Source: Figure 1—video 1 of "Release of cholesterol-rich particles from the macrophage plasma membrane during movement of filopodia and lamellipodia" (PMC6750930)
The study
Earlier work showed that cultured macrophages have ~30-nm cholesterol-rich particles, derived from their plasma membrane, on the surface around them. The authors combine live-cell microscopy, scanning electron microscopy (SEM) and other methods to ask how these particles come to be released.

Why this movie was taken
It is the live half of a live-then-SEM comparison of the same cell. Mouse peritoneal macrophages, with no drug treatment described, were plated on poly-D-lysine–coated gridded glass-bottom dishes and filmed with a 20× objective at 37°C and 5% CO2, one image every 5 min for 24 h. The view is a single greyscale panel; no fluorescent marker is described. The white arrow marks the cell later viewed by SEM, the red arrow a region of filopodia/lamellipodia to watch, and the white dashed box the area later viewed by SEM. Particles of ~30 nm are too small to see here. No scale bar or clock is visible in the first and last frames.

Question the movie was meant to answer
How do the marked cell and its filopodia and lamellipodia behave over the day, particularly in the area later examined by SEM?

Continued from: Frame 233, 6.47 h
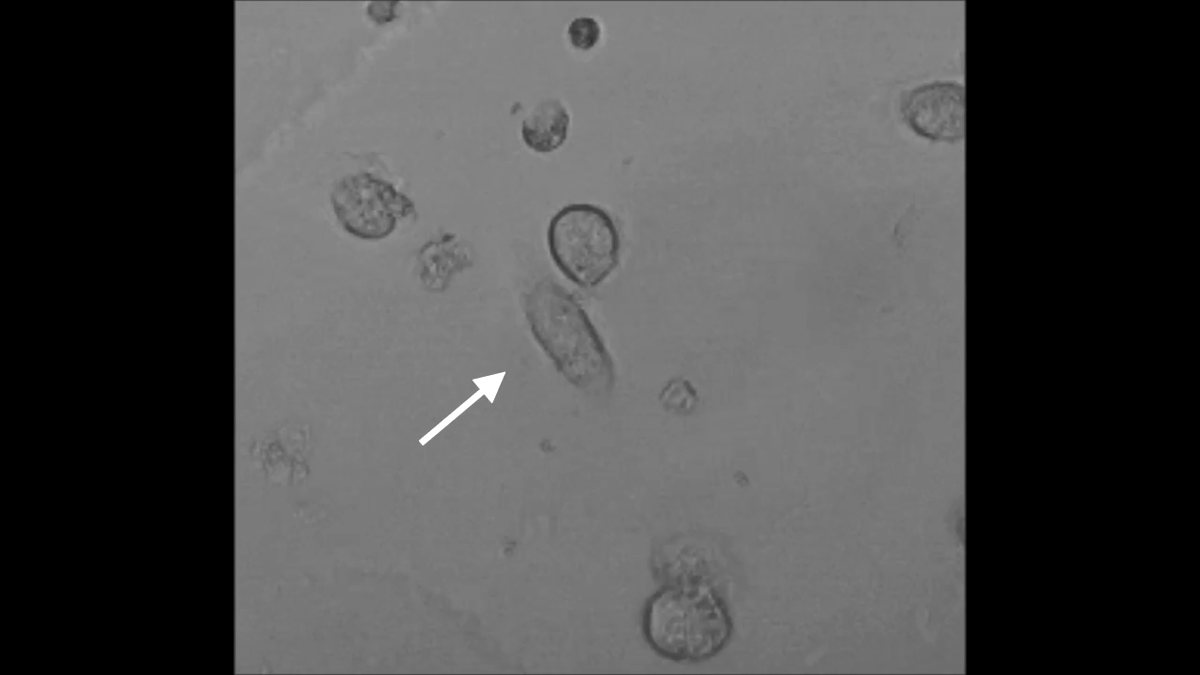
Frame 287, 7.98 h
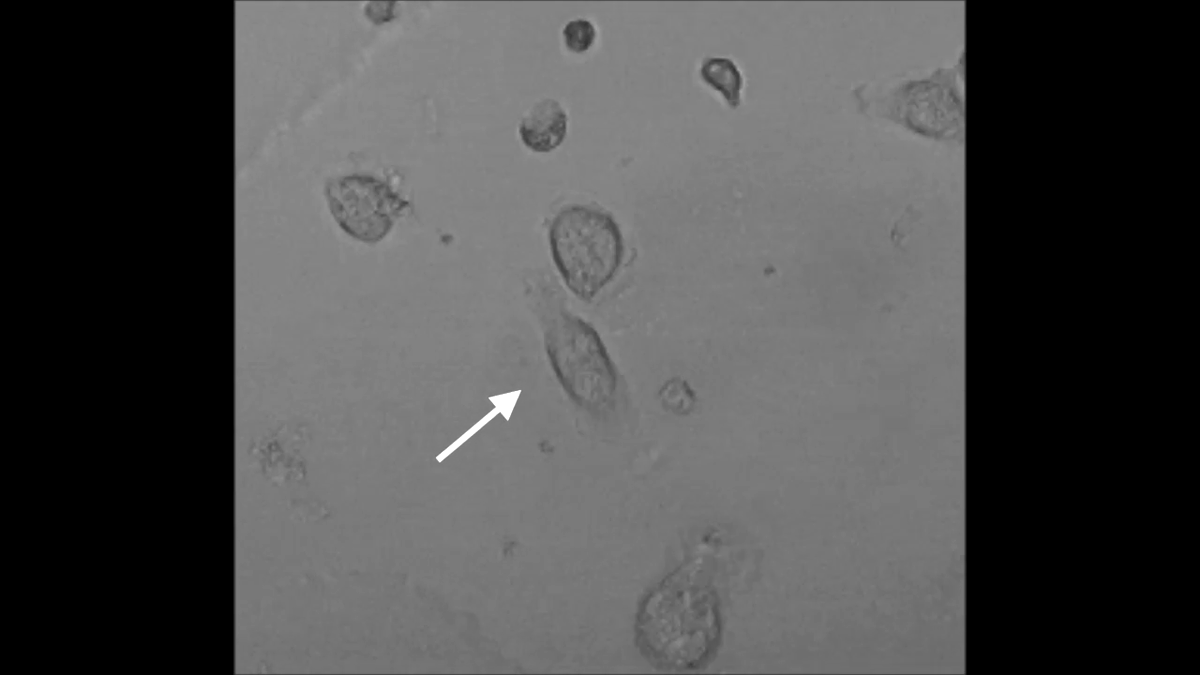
The marked macrophage works its way off its neighbour, with its lower front leading and its upper end held back. The lower sheet grows to a wide, ragged veil by 7.23 h, shrinks by 7.73 h and returns at 7.98 h, while the body slides about a quarter of its length that way. A clear gap opens between the two bodies at 7.31–7.53 h, is briefly bridged by a point from the neighbour at 7.65 h, and opens again. The marked cell's upper edge stays behind as a thin, tapering sheet, so adhesions there probably hold while the cell body is pulled forward. A bright, rounded inclusion in its leading half, clearest at 6.98–7.20 h, may be the body it took up.

The neighbour is now protruding more strongly: its crisp rim frays from 6.98 h, thin fringes remain around its flanks, and from 7.65 h it tapers to a point at the marked cell.

The large lower cell reaches a neck into the pale sheet at 7.48 h and tapers into it by 7.98 h. That sheet may be its own lamellipodium, although it lies apart from the cell at 6.98 h, which keeps a second cell or its remains possible.

The cluster over the stuck speck is gone by 6.73 h, supporting drift. The macrophage at the far edge flattens behind a broad, pointed sheet.

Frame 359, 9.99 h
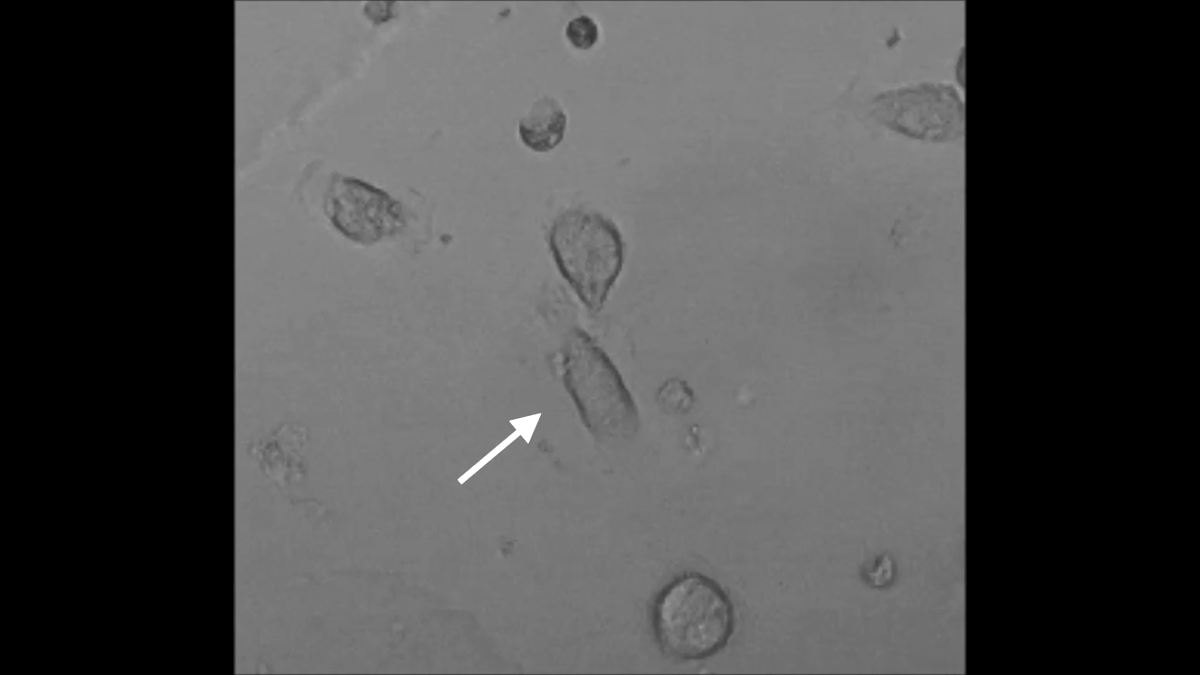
The marked macrophage keeps crawling off its neighbour, sliding about a quarter of its length behind a lower lamellipodium that persists, though its extent varies. Its trailing upper end is active as well: a rounded fold curls up there at 9.32–9.82 h and spreads into ruffles by 9.99 h. A faint ragged patch stays near its old upper end as the body pulls away, probably membrane still held by adhesions, though a thin sheet may still join it to either cell. The neighbour, already tapered, lengthens into a teardrop pointing at the marked cell and comes close to touching it again at 8.82–8.99 h, consistent with tension through a residual contact or its own protrusion.

The large lower cell withdraws its sheet and is crisply round by 9.99 h. A bright inclusion at 8.15–8.37 h and a ring-like one at 8.65 h appear in it as the sheet beside it disappears. These fit engulfment of what remained there, although detachment of the remains or a macropinocytic vacuole is possible.

The lone macrophage ruffles mainly toward the pair, then spreads veils from both ends without travelling. Small tailed cells seen at widely separated sites are probably faster-moving leukocytes.

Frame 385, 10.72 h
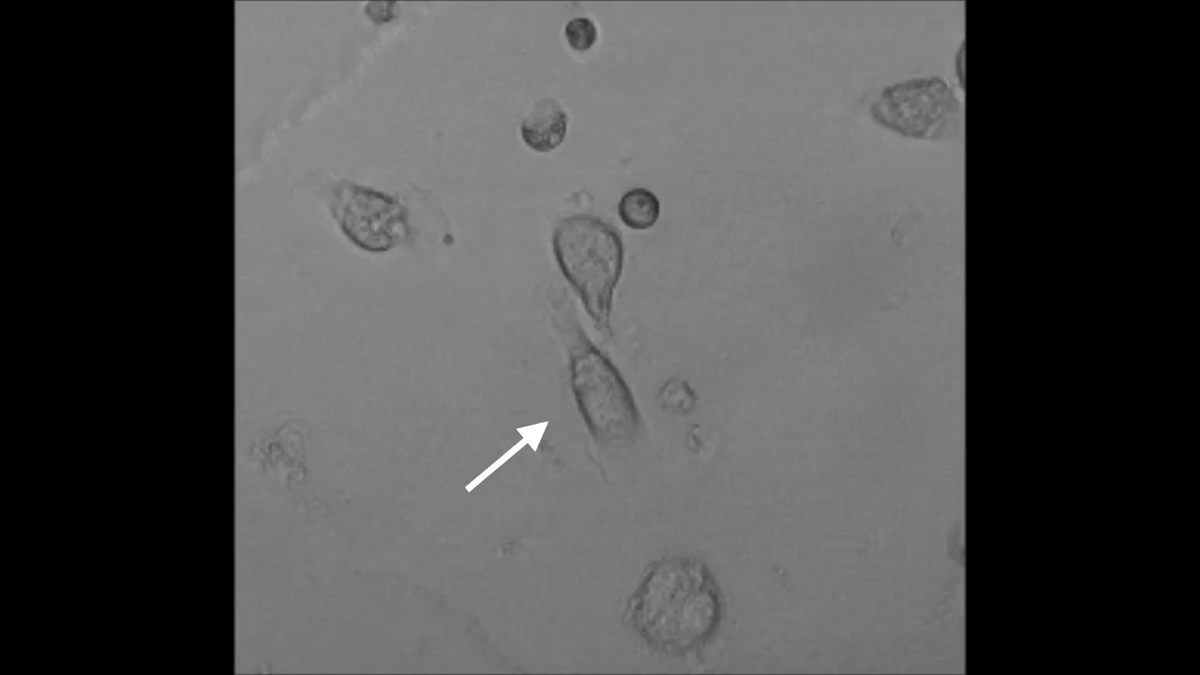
The marked macrophage has almost stopped advancing and is being stretched between its lower sheet and a held-back rear. Its upper end ruffles until 10.35 h, then smooths and narrows into a tapering tail by 10.72 h. That tail now runs into the faint patch left near the old contact, so the patch was probably still-attached membrane rather than shed material. Adhesions there probably resist contraction of the cell body, drawing the membrane thin.

The neighbour's point lengthens into a narrow stalk, sliding alongside that tail instead of meeting it end to end. Its body stays put while small ruffles come and go at the opposite end, so active protrusion or adhesion to the glass may shape it as much as tension from the marked cell.

The large lower cell turns ragged from 10.10 h and is broader with a ruffled margin by 10.72 h, suggesting renewed spreading. The dark, round cell that arrives near the pair wanders irregularly without protrusions, so it is probably drifting, not crawling.

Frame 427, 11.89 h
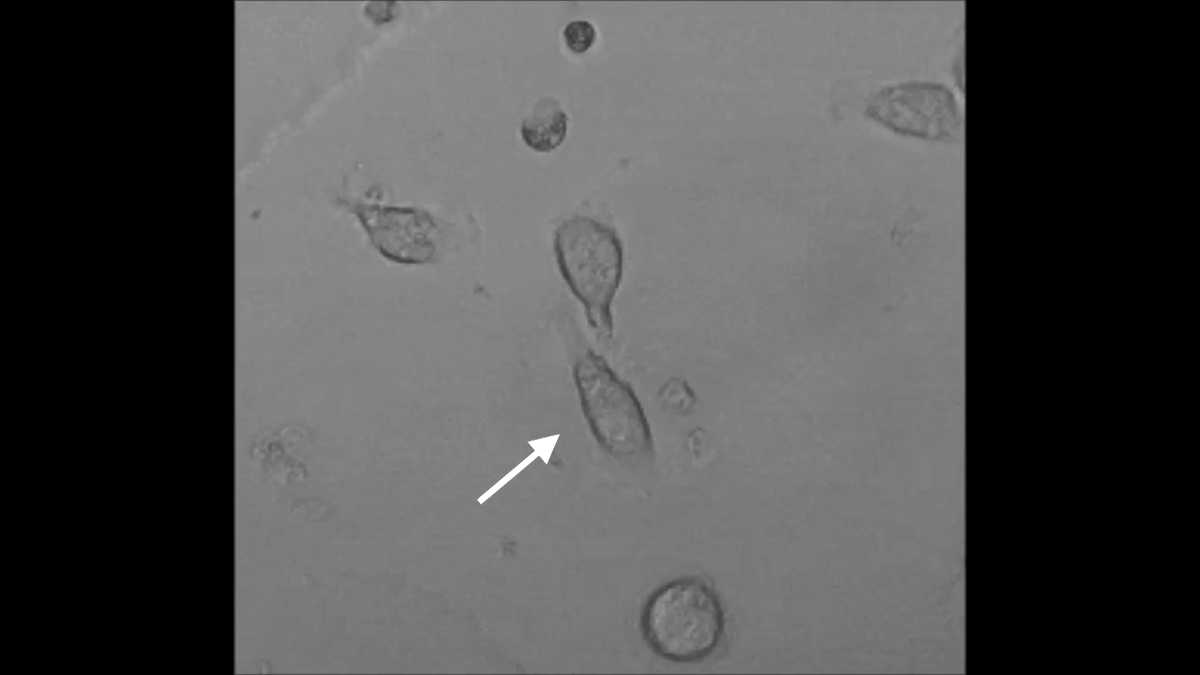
The marked macrophage is slowly bringing its rear forward instead of being stretched further. Its body slips a small fraction of its length behind a persistent but variable lower sheet, while its tapered upper end becomes short and blunt, ruffling at 11.30 and 11.50 h. Rear adhesions are probably yielding to contraction, but a faint sheet still lies where the tail ran, so some membrane remains held there. The neighbour's stalk nearly meets this rear at 11.30–11.50 h, then ends in two prongs across a gap. Its body has not followed, which favours local protrusion or anchorage over pull from the marked cell.

The large lower cell flattens until 11.30 h but is crisply round by 11.50 h, so its spreading was reversible too.

The lone macrophage crawls toward the pair, drawing its rear into a thin tail, and takes back the speck it left there eight hours earlier. Its lamellipodium already surrounds the speck at 10.83 h; the speck then moves inward to the edge of the cell body by 11.00–11.16 h and is no longer separate by 11.33 h. Rearward flow in the lamellipodium probably carried it, so material left on the glass can be collected again. The dark round cell sweeps past and disappears by 11.69 h, confirming drift.

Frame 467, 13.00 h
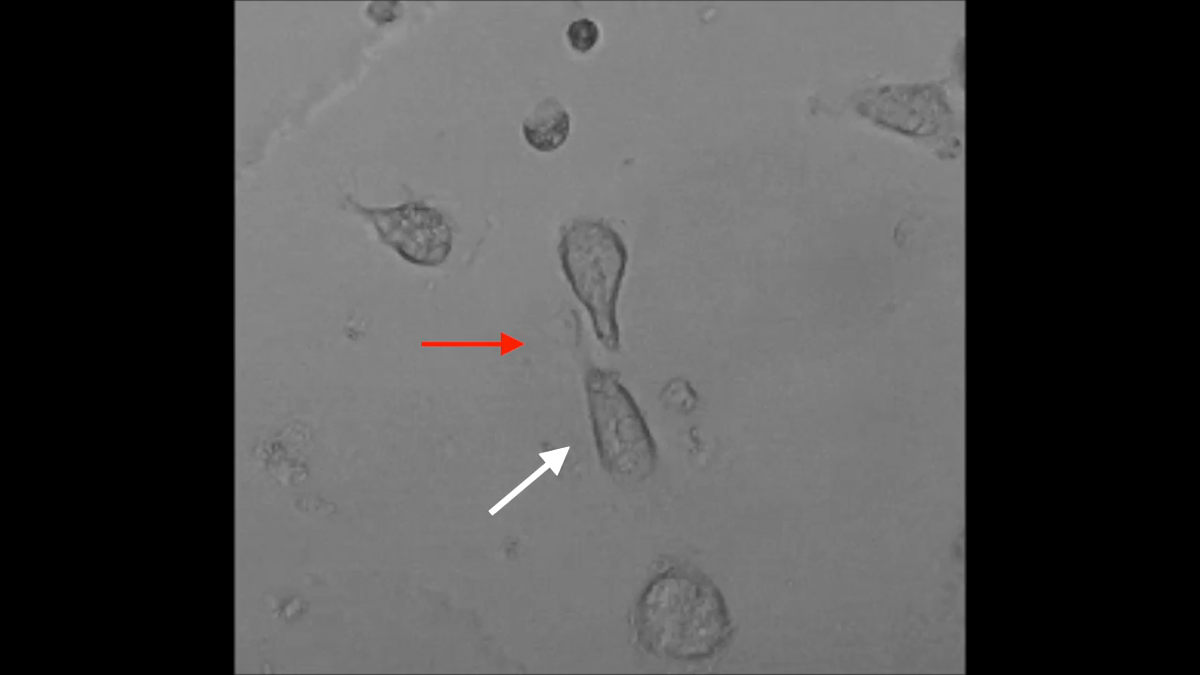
The marked macrophage keeps a thin, active sheet at its upper end while its body slips slightly further off the neighbour. The red arrow now marks this sheet. The cell tapers into it at 12.25 and 12.45 h and has a blunter end at 12.64 h, while the faint membrane beyond fans out, turns grainy and forms a darker ridge beside the neighbour's stalk by 13.00 h. This remodelling corrects my view of it as mainly passively held membrane: actin is probably still protruding it while adhesions resist the body's retreat. The lower sheet is faint by 13.00 h, so neither end is dominant.

The neighbour's two prongs merge into one longer stalk reaching almost to the marked cell. Its body barely follows, so protrusion remains more likely than pull, though contact is unproven.

The large lower cell alternates between veiled and crisp-rimmed before ending broader and ragged. The lone macrophage creeps toward the pair, its body stretching away from an anchored tail.

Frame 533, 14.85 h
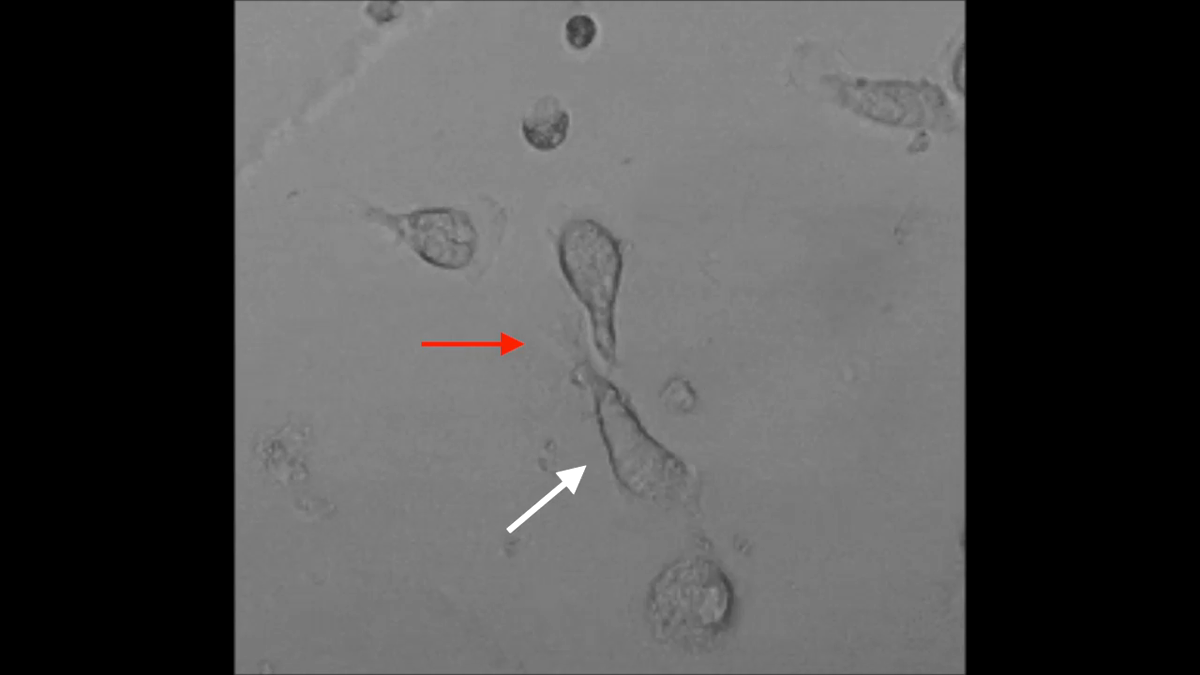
The marked macrophage swallows a second stuck body while being drawn out between two active ends. A ruffle from its lower flank reaches the lower of two stuck bodies at 14.46–14.62 h, curves round it like a cup at 14.68 h, and brings dark grains to the cell's edge by 14.79 h; by 14.85 h they lie within its outline and the glass there is bare. This looks like phagocytosis, though no marker shows internalisation.

Its lower sheet, visible at 13.67 h and again from 13.93 h, leads as the body slips a little further off the neighbour and broadens toward the large lower cell. Its upper end narrows into a neck joined to the membrane at the red arrow. Folded membrane is mobile there: a grainy fold lies along the flank at 13.40–13.67 h, and a refractile, rounded fold stands at the neck's tip at 14.46 h, swings aside and is still joined by a thin sheet at 14.85 h, while the fainter fan beyond persists. Probably ruffling and adhesion at the rear resist traction from the front.

The neighbour's stalk lengthens slightly while ruffles recur at its opposite end. The lone macrophage advances behind a broad lamellipodium, and its tail shifts forward too, so rear adhesions are yielding. The large lower cell still alternates between veiled and crisp-rimmed.

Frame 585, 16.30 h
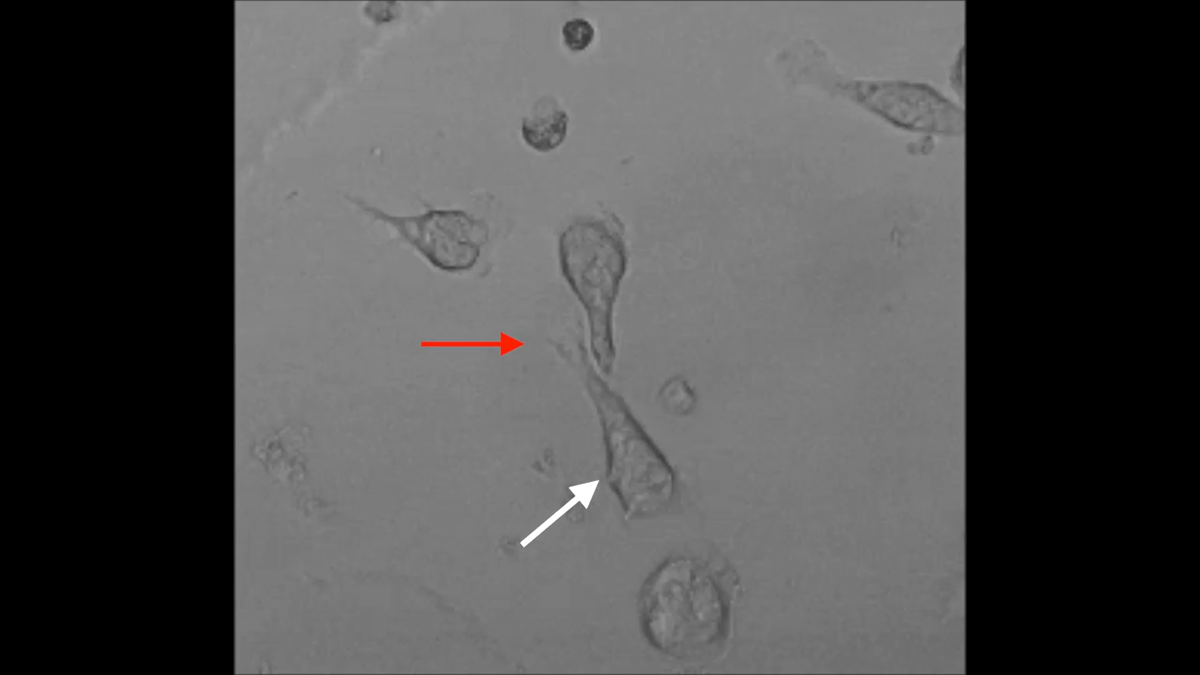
The marked macrophage is losing its lower sheet while its upper end is remade into a long, branched attachment. The lower edge withdraws by 15.10 h, puts out only a brief veil at 15.57 h, and ends angular with a short spike. Rounded inclusions now sit in its lower body, first at 15.01 h at the flank where it drew in the stuck body. The body still slips slightly down, so contraction against remaining adhesions probably contributes more than a broad lamellipodium.

The upper neck shortens to a blunt end at 15.10 h, gathers a refractile fold at 15.57 h, then draws out into a taper by 16.30 h. At the red arrow, the fan changes to streaks and a fork of darker strands, which could be filopodia or retraction fibres. The earlier rounded fold swings down the cell's flank, held by a visible strand at 15.13 and 15.29 h. By 15.52–15.80 h a ragged arm joins the stuck fragments beside the cell to its flank, and it is gone by 15.85 h. It was thus probably a tethered ruffle that was drawn back in, although sticky debris carried by the cell is possible.

The neighbour's stalk creeps slightly farther. The lone macrophage's tail now reaches beyond its earlier visible tip as its front veil shrinks, suggesting rear protrusion as well as stretching.

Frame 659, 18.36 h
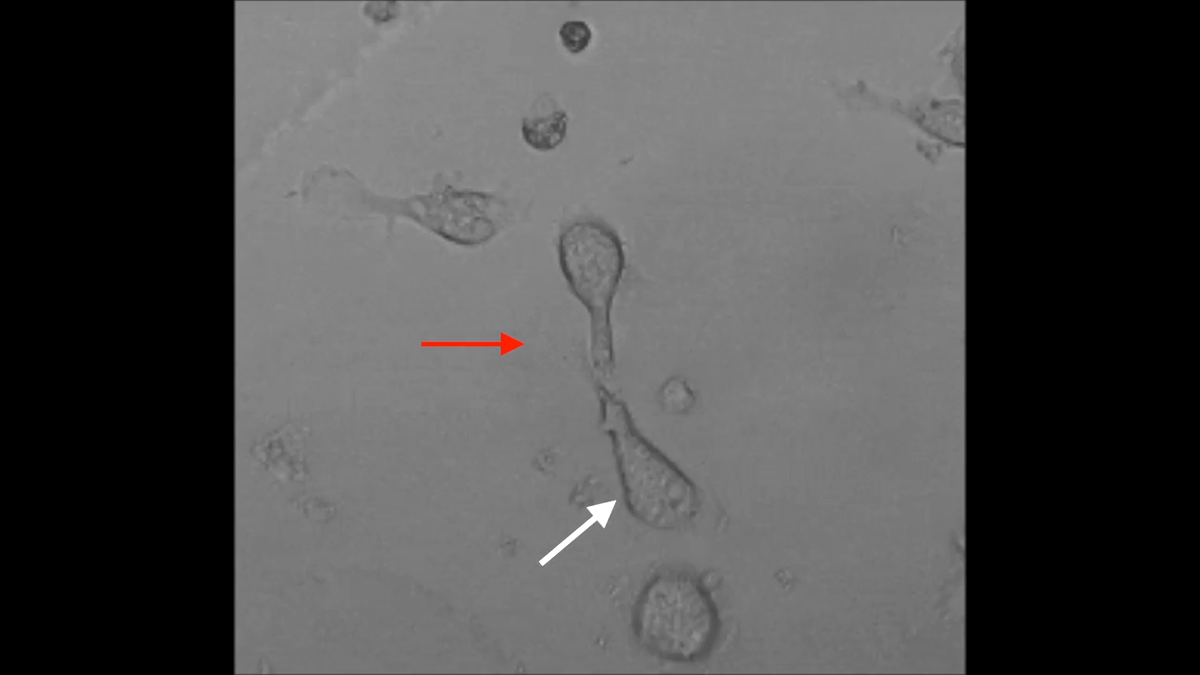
The marked macrophage keeps remaking fine strands at the red arrow as its body slips slightly farther away. The branched membrane thins to a faint fan by 17.00 h, then straight strands stand out at 17.13–17.33 h, fade, and return at 17.97, 18.14 and 18.31 h. At 18.36 h only a short, folded fork is clear, close to the tip of the neighbour's narrowed stalk. Strands that come back within minutes fit renewed filopodia or thin sheets with ribs better than passive fibres alone, though changes in focus could also reveal and hide them. There is little lower sheet, so contraction against this attachment probably does more than forward traction. Membrane residue on the vacated glass could be too thin or small to see here.

The lone macrophage's tail shortens overall until 17.67 h as its body creeps toward the pair, then fans into a lamellipodium from 17.86 h that reaches well beyond the old tip by 18.36 h. This strengthens the case for rear protrusion: an anchored tail can become a new front, though the body has not yet followed.

The far-edge macrophage pulls in the long process it held at 16.35 h and draws back by 17.02 h. The large lower cell spreads at 17.33–17.67 h, then regains its crisp rim.

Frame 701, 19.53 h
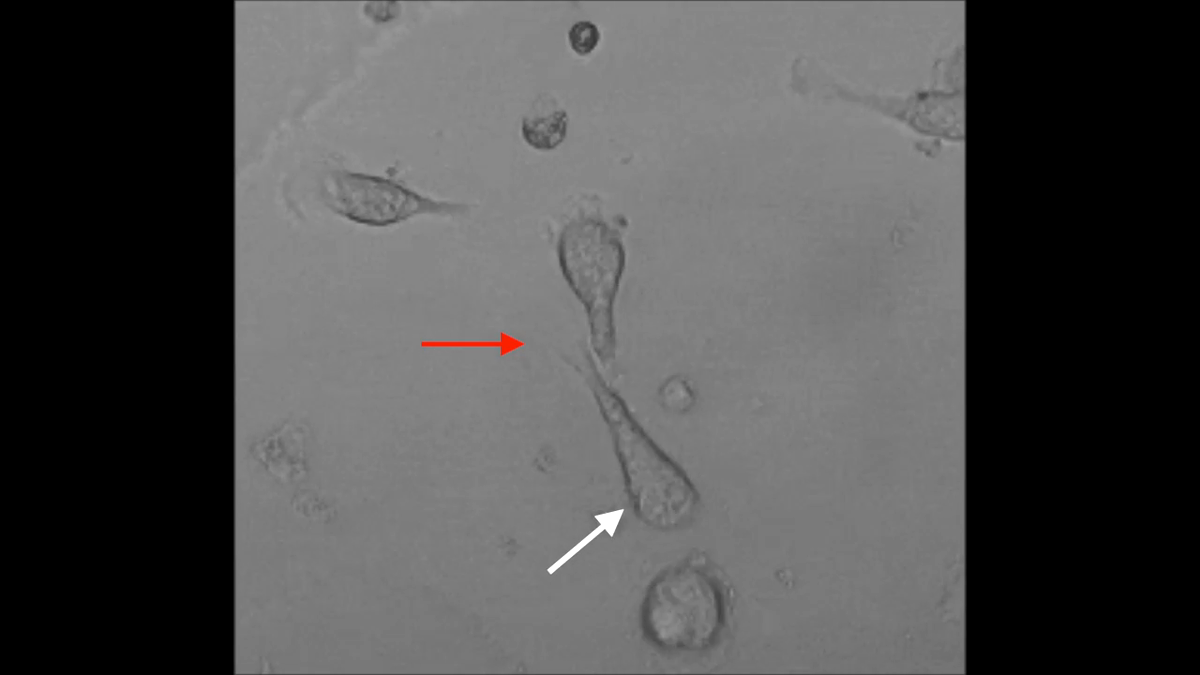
The marked macrophage rebuilds its upper process after the brief folding at 18.36 h. Fine strands fan toward the red arrow again by 18.47 h, and the folded fork rounds into a blunt end by 18.56 h. The neck then lengthens, and by 18.95 h a thin sheet slides alongside the neighbour's stalk. After folding back at 19.14 h, the end redraws into a long taper whose fine strands point toward the red-arrow region by 19.53 h. The body hardly moves, so renewed actin protrusion explains this better than passive stretching; the strands could be filopodia, retraction fibres or both.

The lone macrophage completes its reversal. Its body holds almost still until 18.75 h, then moves about a body length into the former tail's lamellipodium by 18.98 h, leaving a new thin tail toward the pair. Rear adhesions probably yielded suddenly to contraction.

The far-edge macrophage extends a long, blunt-tipped process, while the large lower cell again flattens only briefly, at 18.56 h.

